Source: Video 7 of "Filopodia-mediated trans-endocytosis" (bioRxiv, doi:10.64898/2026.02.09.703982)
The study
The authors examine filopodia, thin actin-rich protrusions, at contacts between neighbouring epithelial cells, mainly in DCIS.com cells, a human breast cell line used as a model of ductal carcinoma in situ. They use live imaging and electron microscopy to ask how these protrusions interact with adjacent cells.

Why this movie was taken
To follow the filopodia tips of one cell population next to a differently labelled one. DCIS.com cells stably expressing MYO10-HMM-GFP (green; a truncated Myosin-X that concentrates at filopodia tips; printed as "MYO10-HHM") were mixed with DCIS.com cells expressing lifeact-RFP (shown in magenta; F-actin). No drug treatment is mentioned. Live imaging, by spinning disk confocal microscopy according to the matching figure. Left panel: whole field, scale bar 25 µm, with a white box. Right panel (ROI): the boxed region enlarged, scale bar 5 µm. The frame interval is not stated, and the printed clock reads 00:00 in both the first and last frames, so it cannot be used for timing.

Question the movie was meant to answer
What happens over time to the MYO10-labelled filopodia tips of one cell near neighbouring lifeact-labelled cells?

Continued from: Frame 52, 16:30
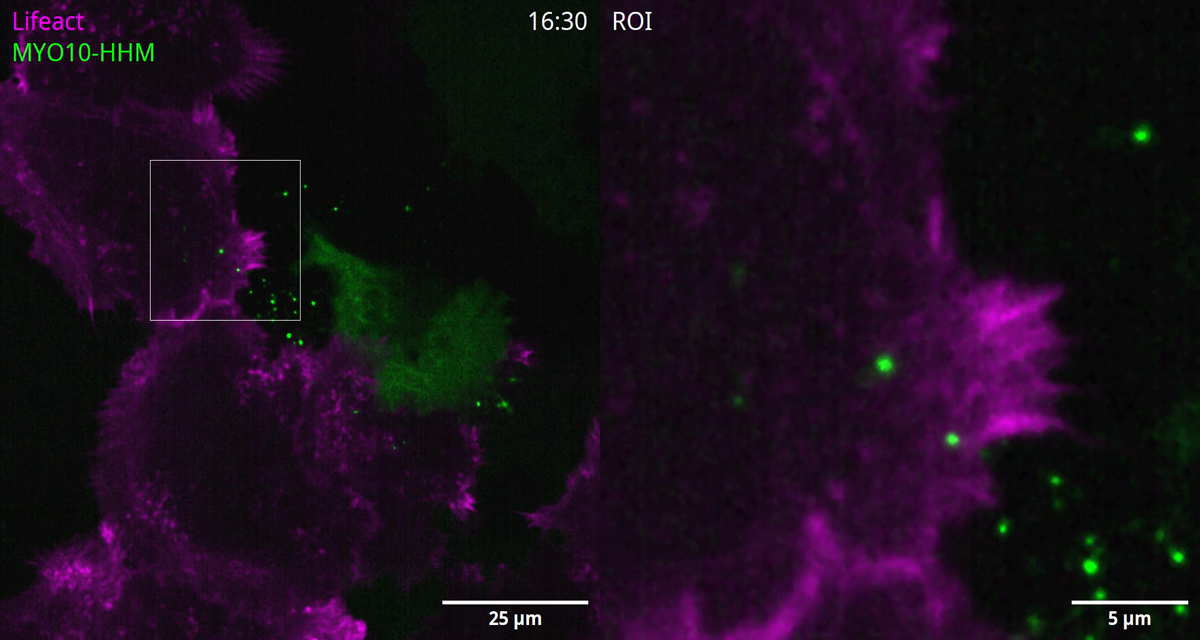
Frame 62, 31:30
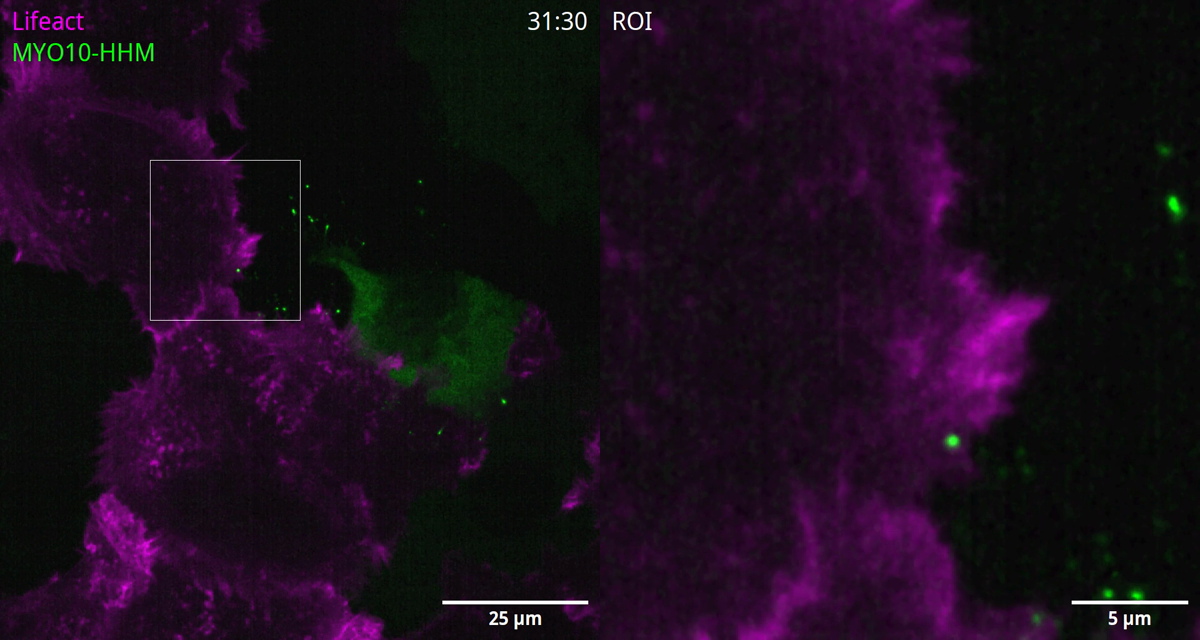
The neighbour keeps carrying the captured MYO10-HMM tip inward until it drops out of view, while a second tip holds fast. The first moves roughly 2.5 µm deeper and dims by 19:30, is almost invisible at 21:00, and shows once more as a faint punctum about 1.5 µm further on at 22:30; from 24:00 I cannot find it. A dimmer punctum deeper inside also drifts and fades over the same minutes. That path, still with no shaft, fits a vesicle moving away from the cell edge, but I cannot tell whether it left the focal plane, lost signal or was degraded. Its destination is therefore unknown.

The second tip barely moves for 15 minutes, although the actin-spiked lobe beside it narrows into a slanted bundle by 28:30 and then broadens. Its stability through this remodelling argues against actin flow alone moving every tip, and suggests firm anchorage, perhaps to the substrate or a local adhesion.

The GFP cell keeps withdrawing its pointed corner, with tips still scattered ahead of it. The lower neighbour spreads into the gap, where many stranded tips disappear; fading, retraction, focus loss or uptake could each explain this.

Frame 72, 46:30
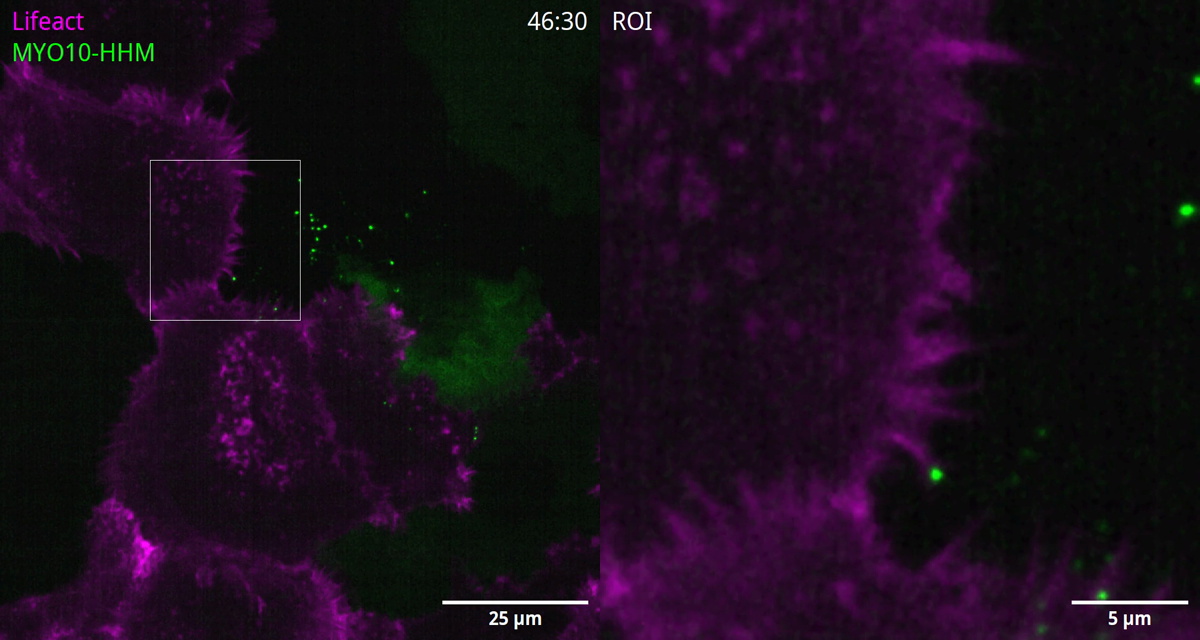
The neighbour withdraws its actin-spiked lobe, but the MYO10-HMM tip beside it stays outside and ends up at the end of a thin lifeact strand. The lobe's front recedes by about 3 µm while the tip drifts only about 1.6 µm, mostly along the margin. It lies in a notch of the edge until 36:00, caps a short actin spike by 42:00, and by 46:30 sits on a curved fibre over the open gap. Because lifeact marks the neighbour, this fibre is probably a retraction fibre or a filopodium stuck to the tip. The slow drift suggests that the anchorage yields under pull, whether the tip is held by substrate, adhesion or both. So edge retreat does not by itself draw a tip in, although delayed capture remains possible.

The GFP cell's upper corner withdraws by a further 3–4 µm, not steadily, leaving more round tips stranded, while the lower neighbour spreads against its flank. I see no new inward transport.

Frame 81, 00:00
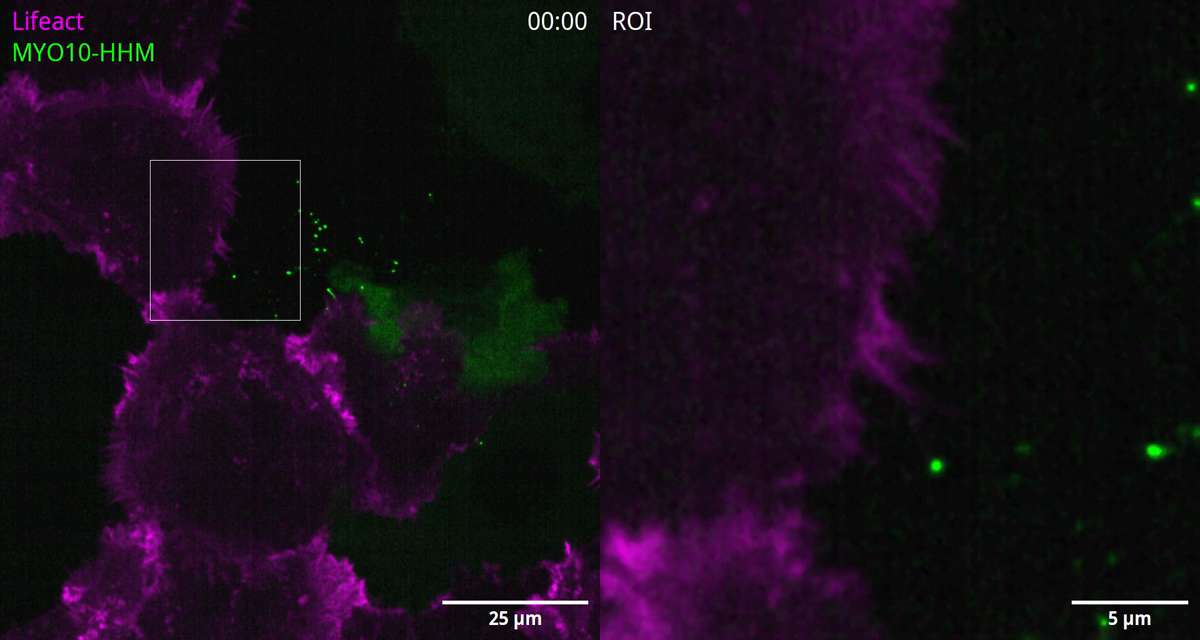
The neighbour's hold on the stranded MYO10-HMM tip thins almost to nothing instead of drawing it in, and the tip stays where it was, so the substrate is probably its main anchor. The clock has passed two hours, and over these 13.5 minutes the tip shifts only about 0.4 µm. The neighbour's lifeact strands point at or reach it through 58:30, with two thin ones converging there at 57:00 and 58:30, although the margin they arise from keeps remodelling. By 00:00 only a barely detectable trace spans the last 2 µm or so; the strand may be detaching, retracting or thinning. Filopodial contact, even with some pull, is therefore not enough for capture here, at least within this time.

The MYO10-HMM cell, after shrinking back a little further, pushes a rounded lobe about 3 µm toward the gap from about 52:30. Ahead of it a new tip with a faint trailing shaft comes into view at 58:30 and lies roughly 2 µm nearer the neighbour by 00:00, probably a growing filopodium, so probing resumes. Meanwhile, the lower neighbour withdraws from the gap, its actin thickening at the retreating margin, and nothing is visibly carried inward with it. Another lifeact cell now lies across the middle of the GFP cell, probably overlapping it. Fates still differ between tips, and enclosure is unproven.

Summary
Filopodia from the MYO10-HMM cell probe a neighbour whose own actin-rich edge keeps advancing and retreating. I count the clock as wrapping twice past the hour, so the movie lasts about 2 h.

In the first 30 min, many tips hold position while both cell edges move. Most overlap arises because the neighbour spreads over or under tips, although at least one filopodium pushes further in. Shafts become visible as tethers, often beside the neighbour's actin ridges. A small tailless punctum already moves about 3 µm inward between 0:15 and 0:22:30. Between about 0:33 and 0:50, filopodia bend and buckle, one punctum separates and drifts inward, and the long-stationary round spot leaves its place.

As the cells part around 0:57–1:01, two more tips probably detach and move inward with the neighbour. Another travels nearly 5 µm by 1:16:30 and is last seen, faintly, at 1:22:30. Other tips remain in the gap. One becomes linked to the neighbour by lifeact strands, yet is left outside by 2:00, when the MYO10-HMM cell is again extending toward the gap. Fates therefore diverge: tethering, inward transport or stranding, probably depending on anchorage, tension and membrane contact.

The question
The movie answers it partly. MYO10-labelled tips overlap the neighbour and often persist there for tens of minutes, many with shafts leading back to their parent cell. A minority appear to separate and move inward, repeatedly rather than once. The strongest case runs from about 1:06 to 1:16:30, where a compact tip with no visible shaft ends deep within lifeact territory; events at 0:15–0:22:30, 0:39–1:00 (nearly 6 µm) and 0:57–1:01:30 support it. Uptake after detachment is the best reading. However, no membrane or depth information shows enclosure, tracking crosses blurred intervals, and actin flow could drag surface-bound tips. The last frames show that contact does not guarantee capture.

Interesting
1. The neighbour largely creates the overlap and forms actin ridges along filopodia. It may sense or pull on them, or use them as guides. I am fairly confident of the alignment, less so of its cause. Dual actin labelling, membrane markers and Arp2/3 or formin inhibition in the neighbour alone would test this.

2. Tips have different fates: some move inward after a delay, at about 0.6 µm/min in the best case, while others stay stranded. Tension and substrate adhesion may decide this. One filopodium may even divide its fate, its tip going inward while a streak left at the margin becomes the stranded tip. Confidence is moderate. Laser-cutting shafts, altering matrix coating and imaging integrins together with endosomal markers in 3D would test it.

3. The withdrawing cell leaves round MYO10-HMM puncta in the gap, many still present at 1:16:30 and some at 2:00. They could be adhesive remnants that other cells encounter, or tips on shafts too faint to see. I am confident they persist, but not that they are detached. A membrane dye, photobleaching to test motor exchange, and correlative electron microscopy would distinguish these, and untagged or full-length MYO10 would control for the reporter.

